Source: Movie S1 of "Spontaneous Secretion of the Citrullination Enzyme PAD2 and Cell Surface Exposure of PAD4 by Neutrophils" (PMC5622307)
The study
The authors isolate neutrophils from human blood and ask where PAD2 and PAD4, calcium-dependent enzymes that convert arginine in proteins to citrulline, are located and active. In one assay, freshly isolated neutrophils are incubated with recombinant histone H3 as a substrate, and its citrullination is measured.

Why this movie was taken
It is a control for that assay. Histones can be toxic to cells, and dying cells could release their contents, so the cells were filmed under the assay's histone concentration. Neutrophils from healthy donors are in Hanks' balanced salt solution with 1 mg/ml human recombinant histone H3. The grey image shows the cells; blue is DAPI, a DNA dye added to the medium to indicate dying cells. Single field, no untreated panel. The printed clock (h:min:s) runs from 00:00:00 to 03:24:30 over 411 frames, about 30 s apart. Scale bar 25 µm.

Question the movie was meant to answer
Do neutrophils change in shape or viability during incubation with histone H3, and if so, when and in how many cells?

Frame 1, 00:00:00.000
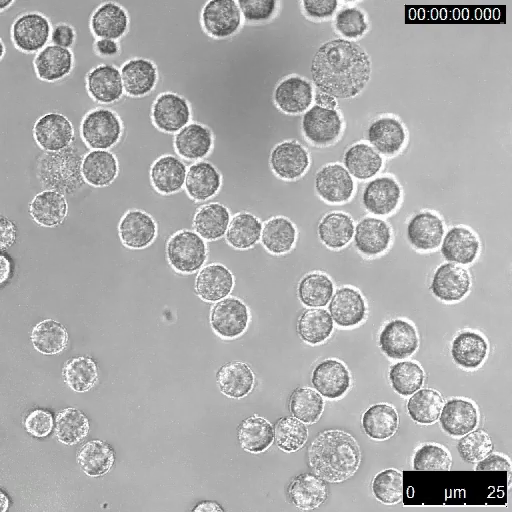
Human neutrophils are short-lived white blood cells with a lobed nucleus and granule-packed cytoplasm, and when stimulated they normally adhere, polarise, crawl and degranulate. Their PAD enzymes need calcium well above resting cytosolic levels, so citrullination of added histone H3 could reflect enzyme at the surface or secreted by living cells, or enzyme spilled from dying ones. H3 is also a potential threat: extracellular histones are strongly cationic, and in other work they bind anionic membranes, permeabilise them and admit calcium. DAPI tests for this because it largely stays out of intact cells but fluoresces on DNA once the membrane fails.

At the start, most of the roughly 65 to 70 cells are resting in form: spheres about 10 µm across, with sharp, refractile borders and no leading edges, many touching in pairs or chains. That contact may be simple settling or histone bridging negatively charged surfaces. No DAPI-stained nuclei are evident, so gross membrane failure is not yet detectable.

Three cells already differ: they are wider and paler with weak borders, and two contain a round inclusion, either a nucleus or a vacuole. They have probably swollen or flattened, perhaps through damage during isolation; without an untreated panel, histone cannot be blamed. A few smaller dark bodies may be residual red cells.

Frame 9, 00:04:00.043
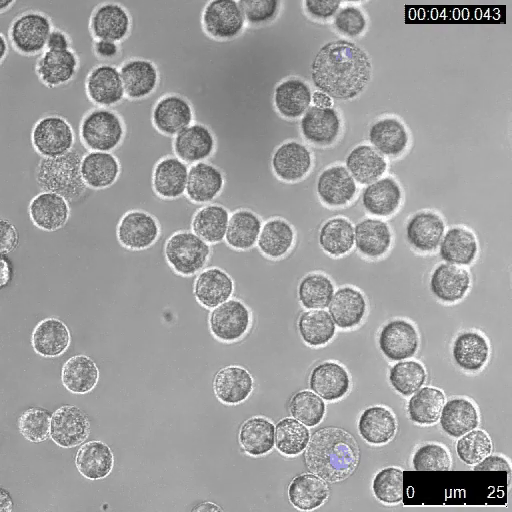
Two of the three swollen cells have now failed the membrane test. DAPI becomes visible in the lower one at about 2 min and brightens, then in the upper one at 4 min. In both, the stain lies in or beside the round inclusion, so this was probably a nucleus rather than an empty vacuole. The cells were already pale and enlarged before staining, so the dye probably reports existing damage, either as leaks widen or as DAPI slowly accumulates to a detectable level; 2 and 4 min need not be times of death. The third pale cell remains unstained, perhaps because its membrane excludes dye or it has little DNA left.

Nearly all the other cells remain round and DAPI-negative. A few outlines become slightly angular or bumpy, including a cell touching a small dark body, which may be early cortical activity, but none polarises or crawls. Detectable permeability is thus confined to about 3% of cells, with no sign of rapid, general lysis by histone.

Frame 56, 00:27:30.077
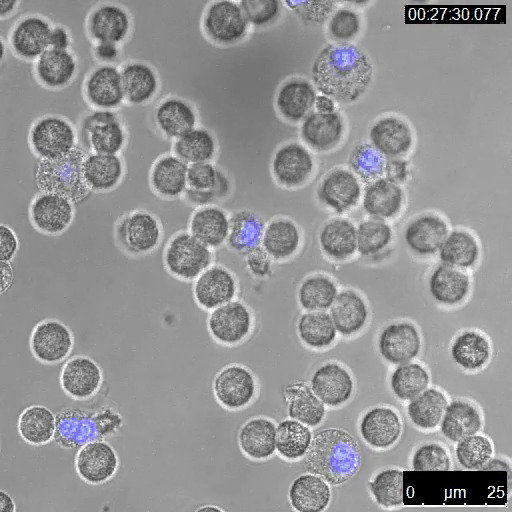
A second group of neutrophils, initially round and DAPI-negative, now swells and bursts. In the mid-field chain cell a smooth, clear bleb inflates to about 6 µm between 16:30 and 18:30, bursts into a ragged spill at 19:00, and DAPI reaches the nucleus at 19:30. The lower-left cell first extends a thin, branched protrusion (5:30 to 8:30), then inflates a round bleb from 12:30, bursts at 14:30 and stains at 15:00. A right-hand cluster cell, pale and granular by 14:30, spills its contents by 17:30 and stains at 18:00. A cell at the top edge also stains, and the third pale cell becomes faintly positive, so it does contain DNA. That makes about seven positive cells, roughly 10%.

A bleb that grows without retracting and then bursts suggests osmotic swelling: a leak too small to show with DAPI, perhaps opened by histone, may admit ions and water until the membrane tears. In other work 40 µg/ml histone H4 made almost 80% of neutrophils take up trypan blue in 20 min (PMC7461478), so H3 at 1 mg/ml appears much milder here. Stained DNA stays compact, with no extracellular trap. Several DAPI-negative cells behave differently, raising clear lobes and drawing them in from about 8 min. Cell contents, possibly including PADs, could already be leaking.

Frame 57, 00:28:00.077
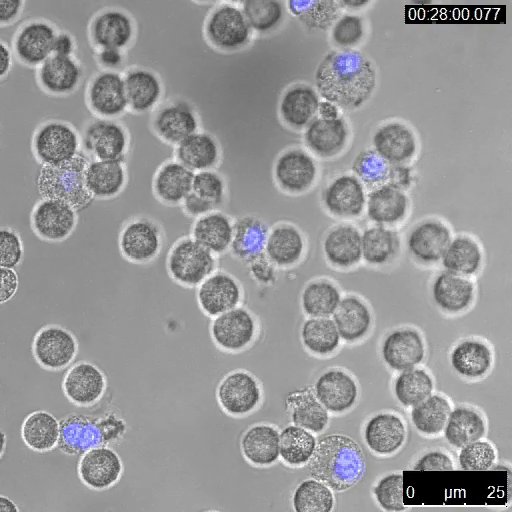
Several DAPI-negative neutrophils are reshaping their surfaces within 30 s, which points to a working cortex rather than passive collapse. An isolated cell left of centre loses the pale lobe on its side and becomes nearly round. A cell in the chain above it draws in the broad, clear lobe on one side but keeps a pale lobe below, and a cell in the right-hand cluster loses its pointed tip. Another in the chain gains a small bump. This speed and reversibility suit blebbing, in which cytoplasm pushes membrane off the cortex and rebuilt actomyosin probably pulls it back, though brief ruffles would look similar. Surface lobes therefore do not by themselves mark a cell about to rupture.

The dying cells behave differently: their ragged fragments persist and their DAPI stays compact. One DAPI-negative cell in the lower middle also keeps a coarse, granular lobe, so it may be more damaged. About seven cells remain positive, with no new ones, and the whole field shifts together, so this is not crawling.

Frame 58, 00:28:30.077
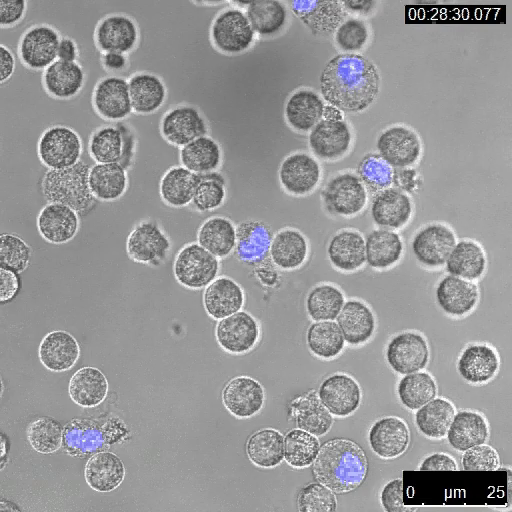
Several DAPI-negative neutrophils keep remodelling their surfaces, and the lobes change sides within 30 s. The small cell in the left-hand chain now has its compact granular body where its pale lobe was, with a crescent on the opposite side. The cell above the pale swollen one has likewise replaced a left-sided notch and lobe with a broad crescent on its right. The sharp line between granular body and clearer crescent suits a bleb lifting off a cortex that holds the granules back. Repeated pressure-driven blebs, or one travelling around the cell, would explain this; the frame interval cannot separate them.

The isolated cell, nearly round a moment ago, now has several ragged projections, so its rounding was only a pause. Whether this is ruffling or early damage is unclear.

The pale cell's faint DAPI has vanished, but focus also changed, so this is not evidence of resealing. No new cell stains.

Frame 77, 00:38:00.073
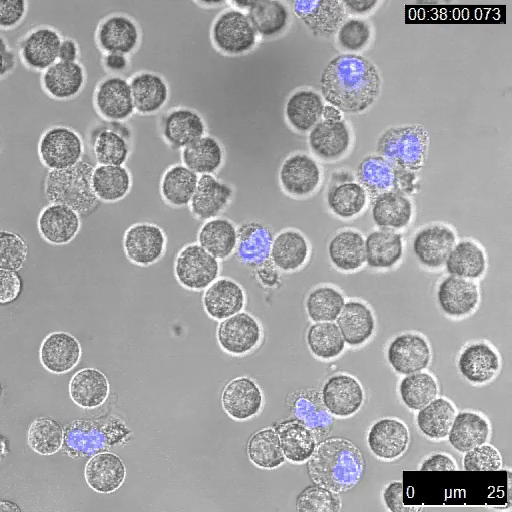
Two more neutrophils lose their membrane barrier, bringing visibly DAPI-positive cells from six to eight; the pale cell that stained faintly until 28:00 has shown no signal since the focus changed. The upper cell of the right-hand cluster, still round at 28:30, turns pale and granular by 30:00 and stains by 31:30. The suspect lower-middle cell, which had carried a coarse lobe since before 28:00, turns transparent enough at 28:30 to show its round nuclear lobes, yet stains only from about 34:30. Its cytoplasm was therefore altered some 6 min before dye entry was visible. A long surface disturbance is not required before rupture, since the cluster cell lacked one.

In both, DAPI first outlines a ring, then fills it within about 1.5 minutes. Dye probably reaches the nuclear rim first, where neutrophil chromatin is densely packed, then penetrates inward. Such quick filling suggests recent, substantial leakage, unlike the early swollen cells. The DNA stays in compact lobes, with no visible trap.

The isolated ragged cell rounds up by 38:00 without staining, favouring reversible cortical activity over early damage. Other DAPI-negative cells keep moving their lobes; the right-cluster cell's shifts from side to base to top. Most cells remain round and unstained.

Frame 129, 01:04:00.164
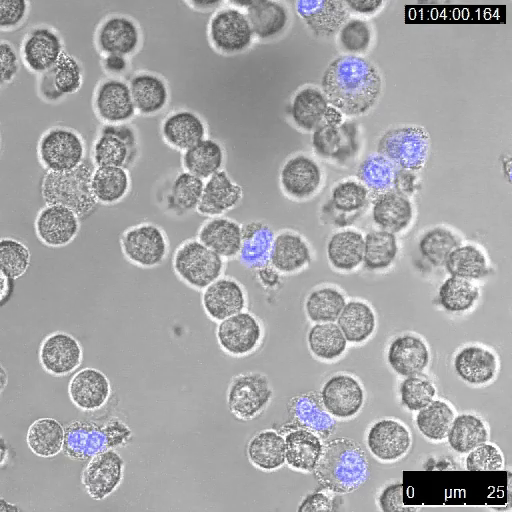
Surface remodelling spreads through the neutrophils while membrane failure nearly stops. The eight clearly DAPI-positive cells remain, and no cell that can be followed joins them in 26 minutes; a stained granular body that drifts in at the right margin at about 57:30 died out of view. Early deaths may therefore represent a fragile subset rather than steadily progressing toxicity.

Roughly a quarter of the cells are now misshapen, including several that were round at 38:00. One cell in the lower-right chain raises a crescent by 46:30, rounds up around 55:30, becomes notched by 59:30, then rounds again with a small bump. Such cycles favour bleb-like, reversible cortical activity. The lower-left neighbour of a dead cell instead elongates, and a chain cell broadens into a wedge, suggesting polarisation or spreading, but neither crawls away. The lower-middle isolated cell has stayed ragged since about 46:30 yet excludes DAPI.

A different cell also changes: the small dark body between the upper-left pair, probably a red cell, turns knobbly from about 52:00 and strongly granular by 55:00. Crenation of this kind suggests that its membrane is stressed as well. Histone binding could drive both responses, but so could ageing in buffer, contact with glass or debris from dead cells.

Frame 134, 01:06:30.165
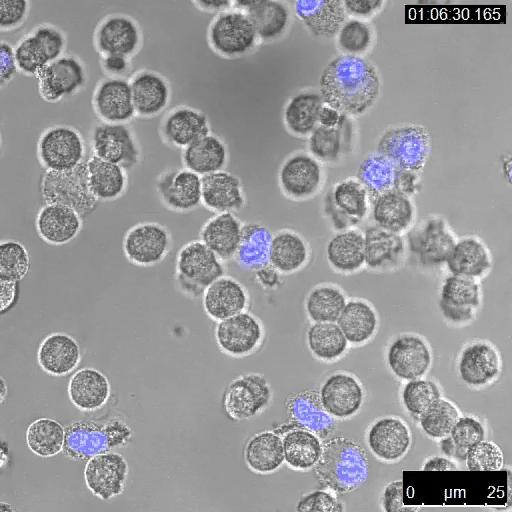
Cortical activity is spreading to more neutrophils, and in individual cells it reverses within about a minute. The DAPI-negative cell beside the stained right-hand pair loses most of its clear lobe by 01:05:00, regains one by 01:05:30, rounds up at 01:06:00 and bulges again at 01:06:30. The neighbour of the dead mid-field cell extends a blunt point, then withdraws it by 01:05:30. Such repeated recovery probably needs ATP and working actomyosin, so these cells are still alive. Previously round cells join in, including the top cell of the left-centre chain and the isolated cell at far right, yet a trio stays smooth, so responses are uneven.

The wedge-shaped chain cell and the elongated lower-left cell also change form repeatedly, weakening my earlier suggestion of polarisation or spreading. None crawls.

Death has not stopped: a cell at the upper-left edge, unstained at 01:04:00, shows DAPI by 01:05:00, making about nine clear positives. Being cropped, it reveals little about its prior shape.

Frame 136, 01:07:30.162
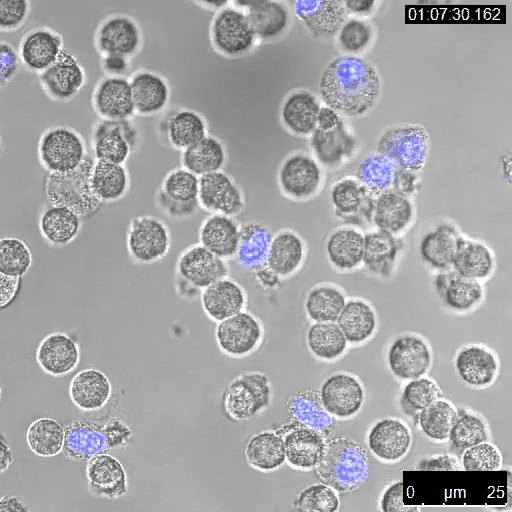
Most of the active neutrophils complete or reverse a shape change within this minute, and new lobes form away from the old ones. The left cell of the central chain loses its left-sided lobe, is nearly round at 01:07:00, then raises a broad, clear lobe at its base by 01:07:30. Its granular body looks smaller once the lobe forms, suggesting that cortical contraction squeezes fluid cytoplasm into the bleb while holding granules back. The top chain cell similarly rounds up before a small lobe appears on its opposite side. These round pauses favour separate blebs, although a bleb travelling out of view remains possible.

The isolated cell left of centre, ragged before 38:00, is again growing a small bump, so activity can return after a long quiet spell. A bilobed cell at upper left rounds up instead, while the trio stays smooth. The lower-middle ragged cell barely changes, suggesting a stiffer or less active cortex, yet still excludes DAPI. No new nucleus stains: vigorous remodelling and membrane failure remain separable.

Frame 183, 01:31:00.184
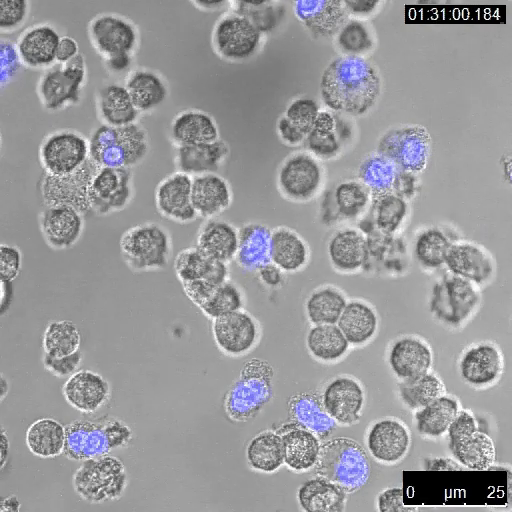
Sustained surface activity now ends in membrane failure in two neutrophils. The lower-middle ragged cell, misshapen since about 46:30, inflates a round granular bleb between 01:08:00 and 01:09:30 while DAPI enters, as a ring that then fills; the bleb stays attached. The cell above the pale swollen one, which had shifted its lobes repeatedly since before 28:00, broadens by 01:27:00, turns evenly pale and granular, and admits DAPI from 01:28:30. Its granular body no longer stands apart from a clear lobe, suggesting that the cortex had stopped confining the granules before dye entry. Its DNA appears as two smooth globules, probably rounded nuclear lobes, with no visible trap.

About eleven cells are now clearly positive. This weakens my separation of remodelling from death and my fragile-subset idea: blebbing can be reversible yet, if prolonged, probably exhausts some cells, perhaps through calcium load or ATP loss.

Roughly half or more of the cells are now misshapen, including the previously round upper-left pair and lower-left isolated cell. A right-cluster cell has become pale and coarsely clumped but still excludes DAPI. The trio remains smooth. The crenated body between the upper-left cells becomes a smooth sphere 4 to 5 µm wide by about 01:20, as a red cell does when it rounds into a spherocyte.

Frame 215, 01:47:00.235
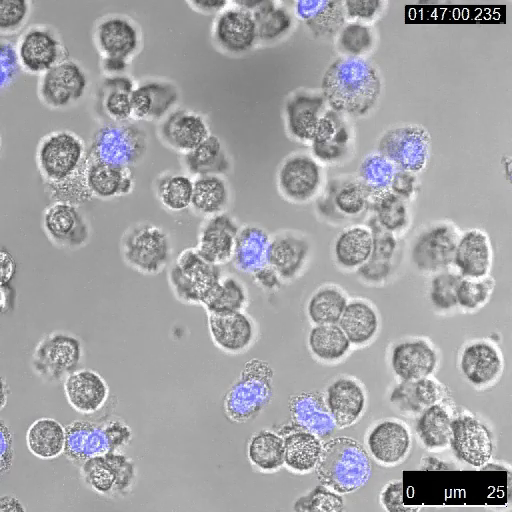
Chromatin is loosening in the most recently ruptured neutrophil. Its DNA, two smooth globules at 01:31, brightens and broadens over about 10 minutes, then blurs into one mottled mass by 01:47, its stained area having roughly doubled to nearly 80 µm². Continued dye entry or a focus shift may contribute, but the lost outlines suggest nuclear swelling. Calcium-activated PAD4 could promote this, since in other work histone citrullination loosens chromatin (PMC3463874), but proteases or osmotic swelling would look similar. The DNA stays within the cell remnant, so this is not an extracellular trap.

One more cell, at the lower-left edge, becomes DAPI-positive, making about twelve. Meanwhile unstained cells keep reshaping: the isolated cell left of centre bulges sideways, then upward, then rounds up, and the smooth neighbour of the dead mid-field cell becomes misshapen. The pale, clumped right-cluster cell regains a smoother, lobed form without staining, so that look did not signal imminent rupture. The trio remains smooth.

The small sphere beside the upper-left cells, dark until about 01:41, begins to lose its contrast by 01:44 to 01:46. Haemoglobin leaking from a red cell would do this, though focus also affects its contrast.

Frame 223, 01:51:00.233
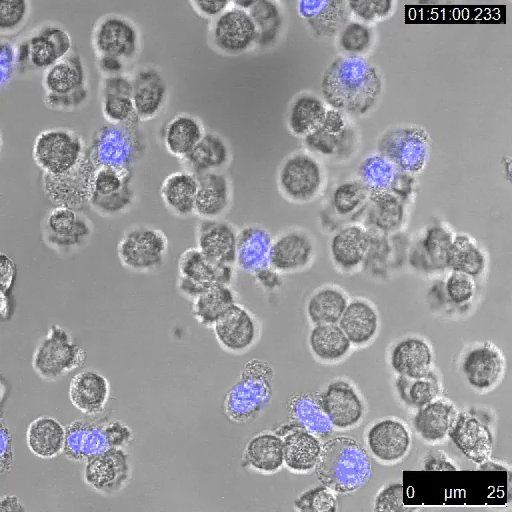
Neutrophil surface activity is intensifying without further membrane loss: the DAPI-positive count stays near twelve. The cell below the pale swollen one shows the cycle best. Its granular body sits opposite a clear lobe that points down and right at 01:47, left by 01:48:30, then, after a rounder pause at 01:49, left again by 01:50:30 and downward by 01:51. Repeated blebs would explain this, as would a lobe travelling around the cell, known in other cells as circus movement, when membrane peels from the cortex at one edge and reattaches at the other.

The sphere beside the upper-left cell is almost transparent at 01:48:30 and 01:49:30, with only a thin rim. It is not that neutrophil's bleb: it descends from the small dark body that crenated and rounded up earlier, so it is probably a red-cell ghost that has lost its haemoglobin. The isolated cell left of centre also rounds up again after several lobes.

Recruitment continues: the round neighbour of a lower-middle dead cell becomes angular, and the far-right isolated cell bulges. The trio remains smooth.

The recently ruptured cell's DNA stays mottled but spreads no further, which argues against progressive trap release.

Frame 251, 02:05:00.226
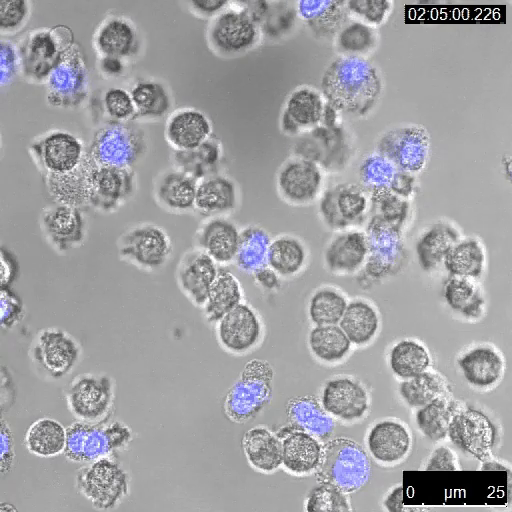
Membrane failure resumes among neutrophils with long surface activity: three more become DAPI-positive, bringing the count to about fifteen, or just over a fifth of the field. The lower cell of the upper-left pair stains first as a small spot by 01:53:30, and the signal widens over about 11 minutes, suggesting a slower leak than in the cells whose nuclei filled within 1.5 minutes, or a packed nucleus that unfolds after rupture. A left-edge cell stains by 01:58. A right-cluster cell turns pale and granular by about 01:58 but stains only by 02:02:30, so loss of cytoplasmic contrast again precedes detectable dye entry. It is probably the clumped cell that had seemed to recover by 01:47, so that recovery was only temporary.

The upper-left DAPI-negative neutrophil appears to fold around the transparent red-cell ghost from about 01:51:30 to 01:58:30, then the ghost stands clear again by 01:59:30. This could be an abortive attempt at engulfment, a normal neutrophil response to a damaged cell, but one object lying over the other would look the same. Others still reshape, and two rounder cells on the left become pointed or ragged. The trio remains smooth, so susceptibility differs even under shared exposure. No extracellular trap appears.

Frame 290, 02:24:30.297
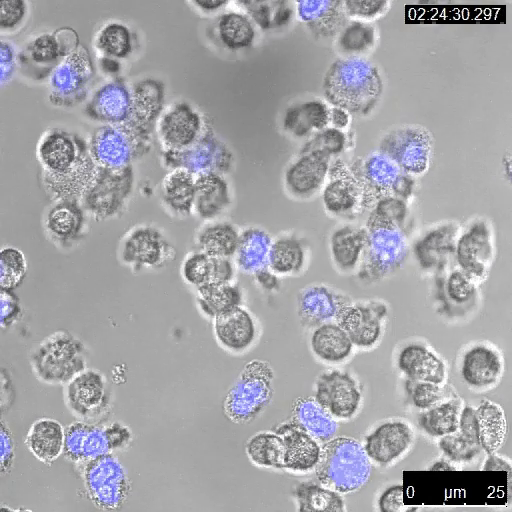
Susceptibility reaches the neutrophils that had seemed resistant. In the trio, the upper-left cell raises a lobe by 02:08:30, is broad and uneven by 02:11:30, spills granular material against its neighbour by 02:18:30 and becomes DAPI-positive around 02:19:30; its right-hand neighbour then grows lobes. Their earlier smoothness was thus delay rather than lasting protection, and failure can follow the first visible change by about 11 minutes.

Three other cells also lose their membrane barrier: the lower-left neighbour of a dead cell from 02:12, a left-centre chain cell whose faint spot at 02:15 broadens by 02:18, and one of the upper-left pair by 02:18. About nineteen cells are now positive, over a quarter. Calcium load or energy exhaustion could drive this later wave, but without an untreated panel, ageing in simple buffer could too.

In the lower early-swollen cell, DNA spreads from a compact nucleus to about two-thirds of the remnant, its stained area rising by roughly a quarter since 02:05. A cell in the right-hand cluster that died in the first half hour shows no such growth, so chromatin decondensation is more likely than a general focus or dye effect. It stays within the outline, so no trap is evident. Other DAPI-negative cells still change their lobes, and two formerly round ones become oval.

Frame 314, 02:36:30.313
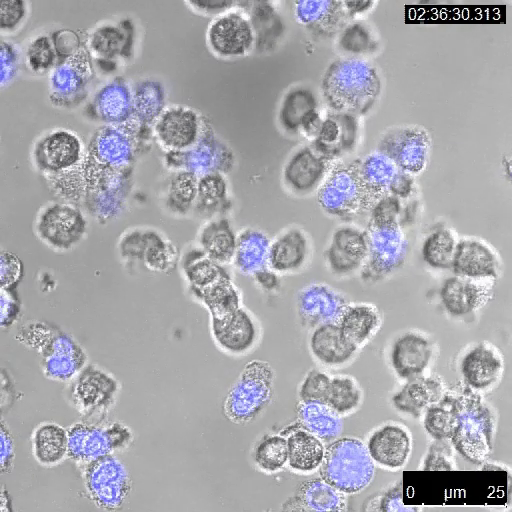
Membrane failure is accelerating: about eight more neutrophils become DAPI-positive in 12 minutes, against four in the previous 19.5, bringing the total to about 27, or roughly 40%. A right-cluster cell stains by 02:28:30, a ragged pale one at left faintly by 02:30:30, and its upper-left neighbour and the ragged lower-left cell by 02:32:30. A lower-right chain cell and a bottom-edge cell follow by 02:34:30, then another at the bottom edge by 02:36:30.

This clustering in time could reflect cumulative calcium load or energy loss reaching a limit in many cells, or proteases and histones spilled by dead neighbours. The lower-left cell's nuclear lobes stand out, unstained, by 02:30, then fill with DAPI and stay compact beside a granular remnant; the chain cell's DNA is more irregular, but no trap extends outward. In the lower early-swollen cell the DNA grows by about another third and now nearly fills the remnant.

Survivors still recover shape: a lower-right cell goes from round to triangular at 02:28:30 and is round again by 02:34:30. The trio's lobed cell turns ragged, then smoother without staining, while its lower partner stays round. The upper-left red-cell ghost persists unchanged.

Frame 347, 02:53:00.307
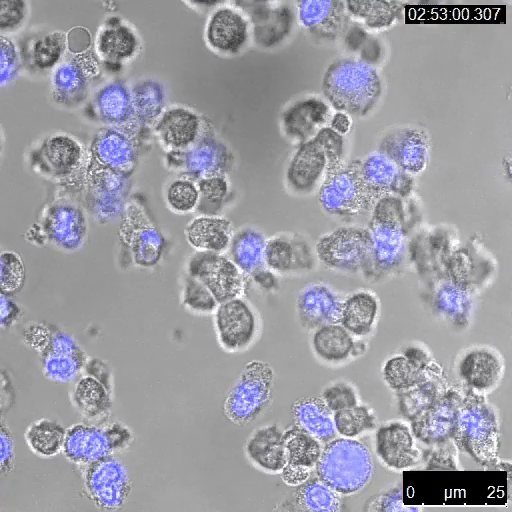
Membrane failure continues but slows. Four neutrophils become clearly DAPI-positive and about two faintly so in 16.5 minutes, bringing the total to about 31 to 33, nearly half the field. The earlier burst was therefore probably uneven loss of a mixed population rather than steady acceleration.

In the right-hand group of three, all are ragged by 02:39 and the upper two lose contrast by about 02:44:30, but only the lower cell stains, faintly from 02:41 and clearly by 02:45. Shared decline with staggered leakage fits a local influence, such as spilled proteases or histones, though coincidence is possible. A left-hand cell, round at 02:36:30, stains by 02:45, a lower-right cell by 02:50, and the isolated cell left of centre by 02:53, ending its long series of recoveries.

Survivors still have a working cortex: a lower-middle cell carries a bleb on top at 02:47:30 and below at 02:50, while the trio's right-hand cell turns jagged, then rounds up unstained. DNA remains within the remnants, so no trap is evident.

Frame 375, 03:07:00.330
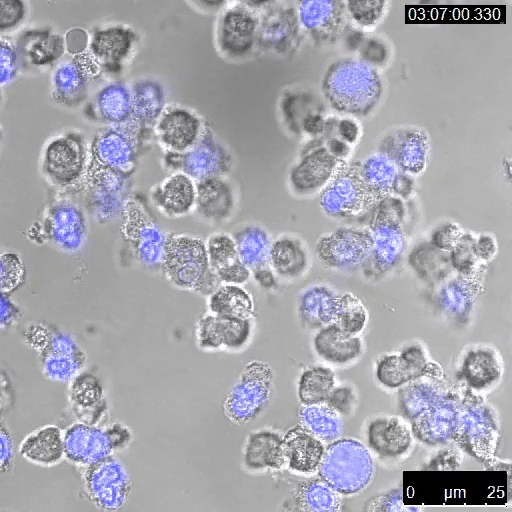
Membrane failure continues slowly, while cells that still exclude dye remodel as vigorously as before. About two more neutrophils stain: a central chain cell turns pale and granular by 03:07 with faint DAPI around rounded nuclear lobes, and a top-edge cell also becomes faintly positive. A lower-right cluster cell brightens from faint to clear. The total is about 33 to 35, roughly half the field.

The last smooth trio cell now joins in: it notches by 02:55:30, elongates, tapers by 03:00 and broadens into a cap by 03:07, still DAPI-negative. Its resistance was therefore also delay, perhaps because its calcium load rose more slowly. A lower-middle cell rounds up at 02:57:30 and bulges again by 03:00, so contractile recovery persists even after three hours.

In the right-hand group of three, the two unstained cells regain sharper, rounded lobes, though focus may contribute; this weakens my reading of a shared decline caused by a dying neighbour. The stained DNA remains within cell remnants, with no trap evident.

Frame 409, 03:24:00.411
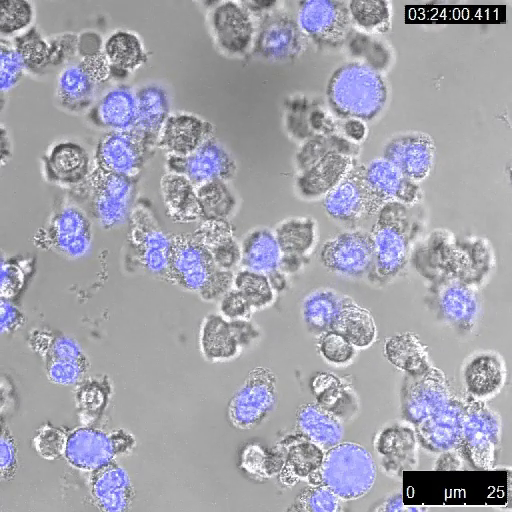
The neutrophil population ends the movie split between permeable remnants and cells that still remodel, with almost no further loss of membrane barrier. The central chain cell with faint rimmed lobes at 03:07 shows a closed ring at 03:09 and fills with DAPI by 03:11, repeating the rim-then-fill pattern of leakage. No other clear new positive appears; the late brightening of the top-edge cell and others may be focus. The total stays near 33 to 35, about half the field.

Old dead nuclei keep loosening. In the lower-left cell that burst at 14:30, the nuclear lobes merge between 03:07 and 03:22 into one smooth mass that fills the remnant, and the DNA of the upper swollen cell spreads to its outline. Both stay inside, so no trap is visible.

Survivors still show cortical contractility: the cell left of the dead mid-field chain cell rounds up by 03:15:30, then turns ragged and frothy by 03:21, unstained. The upper-left red-cell ghost keeps its form while neighbours change.

Remodelling thus began early but took nearly three hours to reach the last cell, and failure came mostly late. In other work lysed granulocytes release PADs that citrullinate added protein (PMC4704541), so leakage could contribute in long incubations, but histone's own role remains unproven without an untreated panel.

